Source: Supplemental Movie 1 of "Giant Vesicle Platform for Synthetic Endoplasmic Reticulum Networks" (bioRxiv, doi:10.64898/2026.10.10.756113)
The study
A cell-free reconstitution. The authors make giant unilamellar vesicles (GUVs, typically about 10 µm) from the phospholipid POPC with or without cholesterol, expose them from outside to a purified membrane GTPase (fruit-fly atlastin or yeast Sey1), and use confocal microscopy to test how lipid composition, protein and GTP affect membrane shape.

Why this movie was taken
It accompanies the condition with atlastin but no GTP. The vesicle membranes are 90 mol% POPC and 10 mol% cholesterol; the outside solution contains 440 µM atlastin and 5 mM magnesium. Green is Oregon Green attached to a fraction of the atlastin, so it reports where the protein is; there is no separate lipid dye. Single panel, 512 by 512 pixels, scale bar 9.4 µm. No clock is printed and the frame interval is not given; the methods say images generally took 1-2 s each, separated by dark periods of about 60 s to limit bleaching. It is not stated whether the focal plane was held constant, and many frames in the file are repeats.

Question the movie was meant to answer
What shapes do the membranes take with atlastin bound but no GTP present, and do those shapes change from frame to frame?

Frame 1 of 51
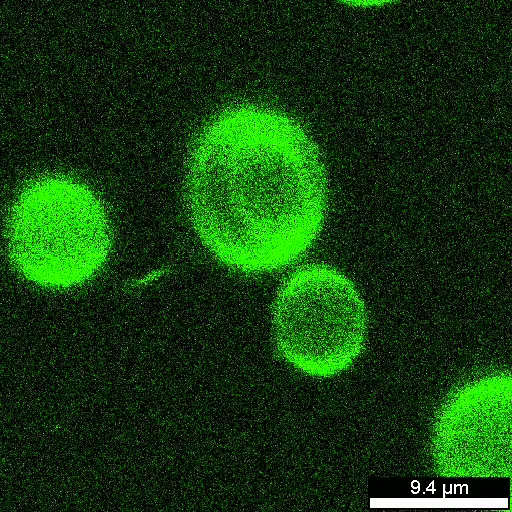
This is a stripped-down test of how atlastin shapes ER membrane: giant POPC/cholesterol vesicles stand in for the ER, and atlastin is supplied from outside. In cells, atlastin sits in the ER by a transmembrane hairpin, with its GTPase domain in the cytosol. GTP binding and hydrolysis let atlastins on apposed membranes pair, change conformation and drive fusion, which builds three-way junctions. Without GTP that cycle should not run, so the movie asks what membrane-bound protein does by itself, for instance whether insertion into the outer leaflet is enough to bend the bilayer.

Atlastin has already accumulated on the vesicles, whose signal far exceeds that of the surrounding solution. The vesicles are still closed and rounded: the central one is slightly oval, roughly 9 by 11 µm, and a smaller neighbour lies against or just below it. That proximity does not show tethering or fusion. The atlastin bands are far thicker than a bilayer, and one vesicle looks filled; probably the section grazes curved caps, though folded membrane or internal protein is possible. A thin strand about 3 µm long, between two vesicles but not clearly joined to either, could be a tubule or a loose atlastin-bearing membrane fragment. One frame cannot show whether these shapes are stable.

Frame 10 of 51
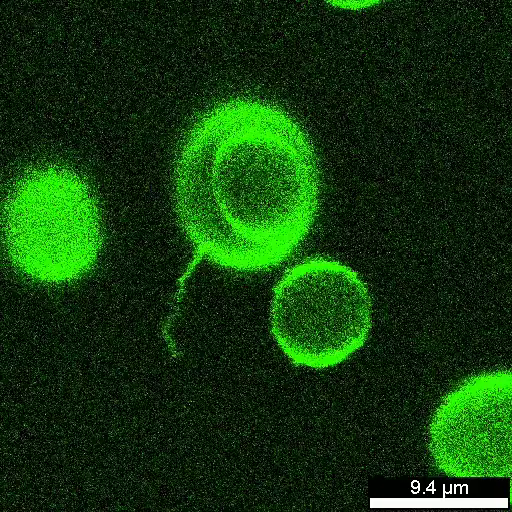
The central vesicle carries a membrane tubule, so atlastin-coated membrane can take a strongly curved shape without GTP. The strand now joins the vesicle at a small cone-shaped base and runs about 8 µm to a loose end; if it is the same strand as before, the loose-fragment reading becomes unlikely. It bends differently from image to image, as a floppy, low-tension tube would under thermal motion. Atlastin inserted in the outer leaflet could favour such outward curvature, but the tubule may also predate the protein. Its greater visible length does not prove growth, since the focal section has probably shifted: the smaller neighbour now shows a thin, round rim, supporting the grazing explanation for its earlier thick band.

The central vesicle also resolves an off-centre inner ring, about 6 µm across. Because atlastin came from outside, this may be an infolding still open to the solution; a nested or overlapping vesicle is also possible. The vesicles remain separate, with no visible fusion.

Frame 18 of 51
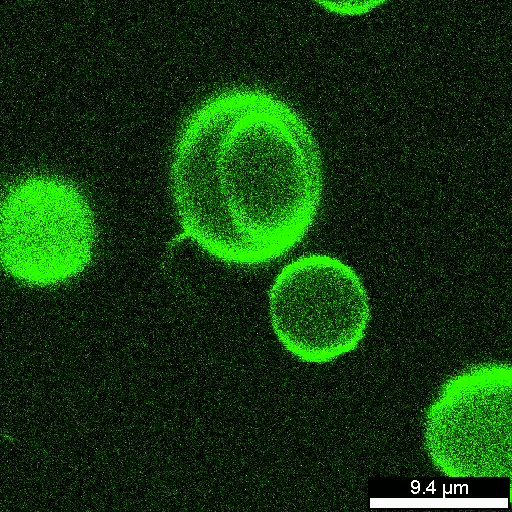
The tubule stays anchored to the central vesicle but swings and bends, so most of it now lies outside the optical section. Its base still meets the membrane within about 1 µm of the same place, but only a short stub is sharp, continuing into a faint curve. In the image between, it hooked sharply near its base and trailed a faint arc to a brighter spot about 5 µm away. That fits a flexible tube moved by thermal motion and flow. Retraction cannot be excluded, but nothing shows the tube shortening or breaking off, and it does not branch or join another membrane, as expected if atlastin's GTP-driven fusion cycle is idle.

The inner membrane of the central vesicle changes outline from nearly round to an oval of about 6 by 8 µm. A soft, low-tension infolding or inner vesicle could deform this way, but the outer outline also looks slightly larger and its band thinner, so a section nearer the equator probably explains much of it.

The smaller neighbour stays separate, but in the image between it carried a small outward atlastin-bearing point on the side away from the central vesicle, which is not in the present section. The large vesicle beyond it, cut off by the edge of the field, now shows a shallow dent, a first hint that it too has slack membrane.

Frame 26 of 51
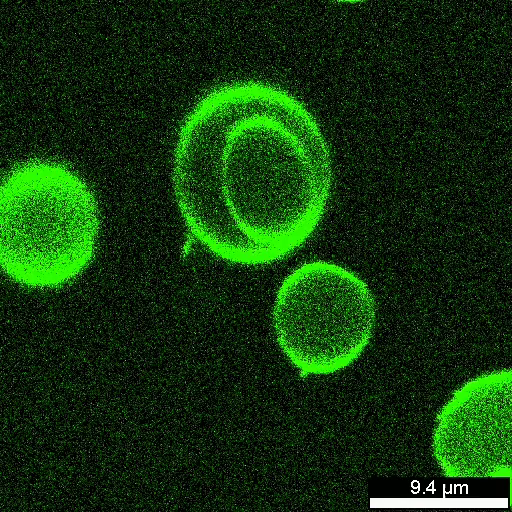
The tubule on the central vesicle persists. Between these two images it came back into view as a kinked strand about 5 µm long, and now only a stub of 1-2 µm shows, pointing in a new direction. The short stub in the previous note therefore did not mean lasting retraction; a flexible tube swinging through the section explains it better.

The smaller neighbour again carries its tiny atlastin-bearing point, under 1 µm, on the side away from the central vesicle. It reappears after being out of view and moves about 1 µm along the rim between the two images, so it is a recurring structure carried by a turning vesicle or sliding in fluid membrane, rather than a newly formed bud. It could be a short tubule base, an attached membrane fragment or a protein cluster.

The vesicle that looked filled now has a dimmer centre inside its bright edge, supporting a grazed cap rather than protein in its lumen. The vesicle at the edge of the field smooths its dent and is now slightly flattened, as slack membrane might. The central vesicle's inner membrane is sharper but still merges optically with the outer one on one side, so a connection remains unproven. No vesicles have fused.

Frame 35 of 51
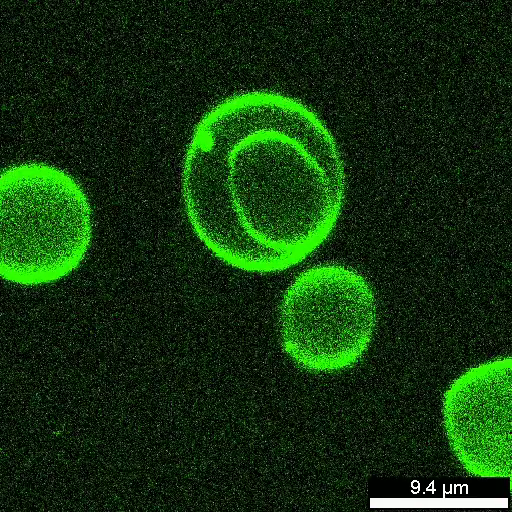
The central vesicle's tubule passes out of the sharp section. After the last note its base was still attached, with a faint curved tail several micrometres long. Now no strand can be traced, but a faint diffuse glow persists off the same flank, just outside the membrane. That fits a tubule swung above or below the section better than one that has retracted or detached, though neither is excluded.

A compact atlastin-rich body, about 1.5 µm across, now sits against the lumenal side of the outer membrane, farther along the same flank. It could be a folded or coiled tubule, an inward bud, a protein–membrane cluster, or an existing structure newly in section; its link to the tubule is a guess. The neighbour's small point has shifted further along its rim into a patch, as rolling would produce.

The inner membrane flattens on one side, then becomes a cornered oval, while the outer outline barely changes. The vesicle at the edge of the field is likewise dented in one image and smoothly rounded in the next. Both suggest floppy membrane with area to spare, though section shifts and movement of the vesicles during the scan contribute. Atlastin-coated membranes still move and deform without visible fusion or branching.

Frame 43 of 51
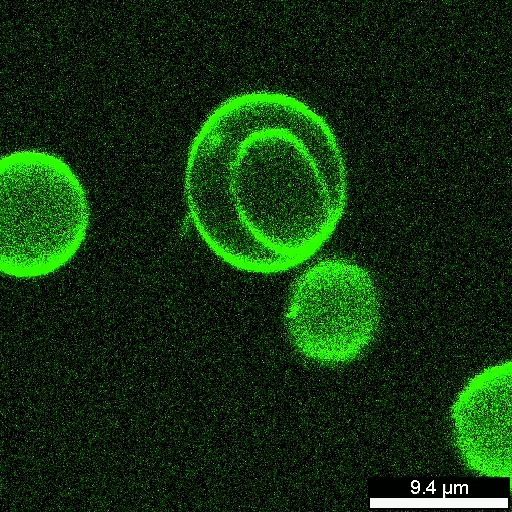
The tubule probably never left the central vesicle. A faint streak reappears off the same flank, and then a stub of about 1.5 µm lies against the outer membrane, close to the old base. This makes complete retraction or detachment in the last interval less likely, although continuity with the earlier tube was not followed.

The compact atlastin-rich body stays bright while the faint streak is visible, so it is probably not the whole tubule folded up. It then dims to a diffuse patch inside the outer membrane, which could mean that it moved out of the section or loosened. The smaller neighbour now looks filled, as a grazed cap would, so a section change or vesicle motion is the simpler reading. Its atlastin-bearing point shifts along the rim, again consistent with rolling.

The inner membrane rounds into a smoother oval and then straightens again along one side, so it fluctuates rather than relaxing to a fixed shape. It remains pressed against or joined to the outer membrane on one side. The vesicle at the edge of the field is briefly drawn to a corner and then loses it, in keeping with slack membrane. No network forms and no vesicles fuse.

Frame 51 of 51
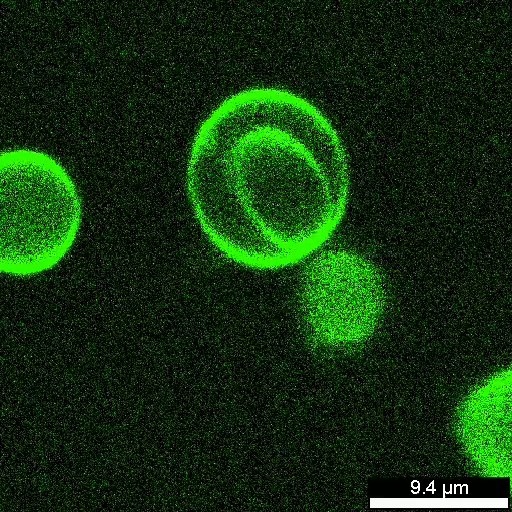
The atlastin-coated vesicles reach the end of the movie still closed and separate, and most of this interval's change probably reflects where the section cuts them. The smaller neighbour and the vesicle beyond it both lose their distinct rims and look filled, as expected if the plane drifts toward their caps; atlastin entering both lumens at once is less likely.

The compact atlastin-rich body returns to nearly full brightness and then dims again to a smear along the outer membrane. This favours movement through the section over the loosening suggested earlier. The tubule shows as a faint streak off the same flank, leaving the vesicle roughly 2-3 µm along the rim from the last stub, and then blurs into a diffuse glow at that place. It is therefore probably still attached but out of the section, although its final length is unknown. The shift of its exit point could come from the vesicle turning or from the tube's base sliding in the fluid membrane. The inner membrane stays oval and joined to or pressed against the outer one.

Without GTP, then, these membranes bend and fluctuate, and one tubule recurs, but no branching, network or fusion appears. Whether atlastin made that tubule cannot be judged without a protein-free comparison.

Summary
Atlastin normally uses GTP to pair across apposed ER membranes and fuse them. Here it binds giant vesicles without GTP, so the movie shows protein-coated membrane with that cycle idle. No clock is given, so times are frame numbers; the 51 frames hold only 13 different images.

Atlastin already coats the closed, rounded vesicles at frame 1. By frame 10 the central vesicle carries a tubule about 8 µm long. Only its base is sharp at frame 18 and a short stub at frame 26. At frame 35 only a diffuse glow marks its flank, a stub shows at frame 43, and a glow again at frame 51, as expected of a flexible tube swinging through the section. The inner atlastin-bearing membrane becomes distinct, changes outline and ends as a tilted oval against the outer one. The left vesicle changes from filled to rimmed while the smaller neighbour ends filled after showing a thin rim. Vesicles centred at different heights in a drifting section could produce both changes, without atlastin entering or leaving any lumen; in the study's companion z-stack, a vesicle likewise goes from filled to rimmed as the plane moves. All vesicles remain separate.

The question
The movie answers this partly. With atlastin but no GTP, the membranes are mostly closed, round to oval vesicles; one has an inner membrane and an outward tubule (frames 10–26), and a neighbour bears a small point (frames 14, 22 and 26). The shapes do change: the tubule reorients (frames 10–26), the inner membrane moves between round, cornered and oval outlines (frames 10–43), and a vesicle at the edge of the field is dented or cornered in some images and smooth in others (frames 18–43). No branching, network or fusion is visible through frame 51, whereas the companion movie with GTP and 10 mol% cholesterol shows branched tubules spreading from one vesicle. Section shifts, sparse sampling and repeated frames prevent separating true remodelling from motion, especially at frames 43 and 51. Without a protein-free comparison, the movie cannot show that atlastin made these shapes.

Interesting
1. The inner membrane carries atlastin although protein was added outside (frames 10–51). It may be an infolding open to the solution, or a nested vesicle labelled through a transient leak. I slightly favour an infolding, but the inner space and the gap around it look equally bright, which does not separate the two. An impermeant dye added outside, with z-stacks, would show whether the inner space is open.

2. The inner membrane stays against the outer one on the same side, facing the smaller neighbour, from frame 10 to 51. This could be a neck, adhesion or simple crowding. The persistence is fairly clear; the cause is not. A lipid dye with photobleaching recovery would test membrane continuity, and protein-free vesicles would test whether atlastin is needed.

3. The tubule recurs on one flank, its exit point wandering a few micrometres, and an atlastin-rich body appears farther along that flank (frames 35–51). Atlastin might gather on curved membrane, or these may be preformed defects or aggregates. Confidence is low. Imaging before and after adding protein, with atlastin-to-lipid ratios, would distinguish them.

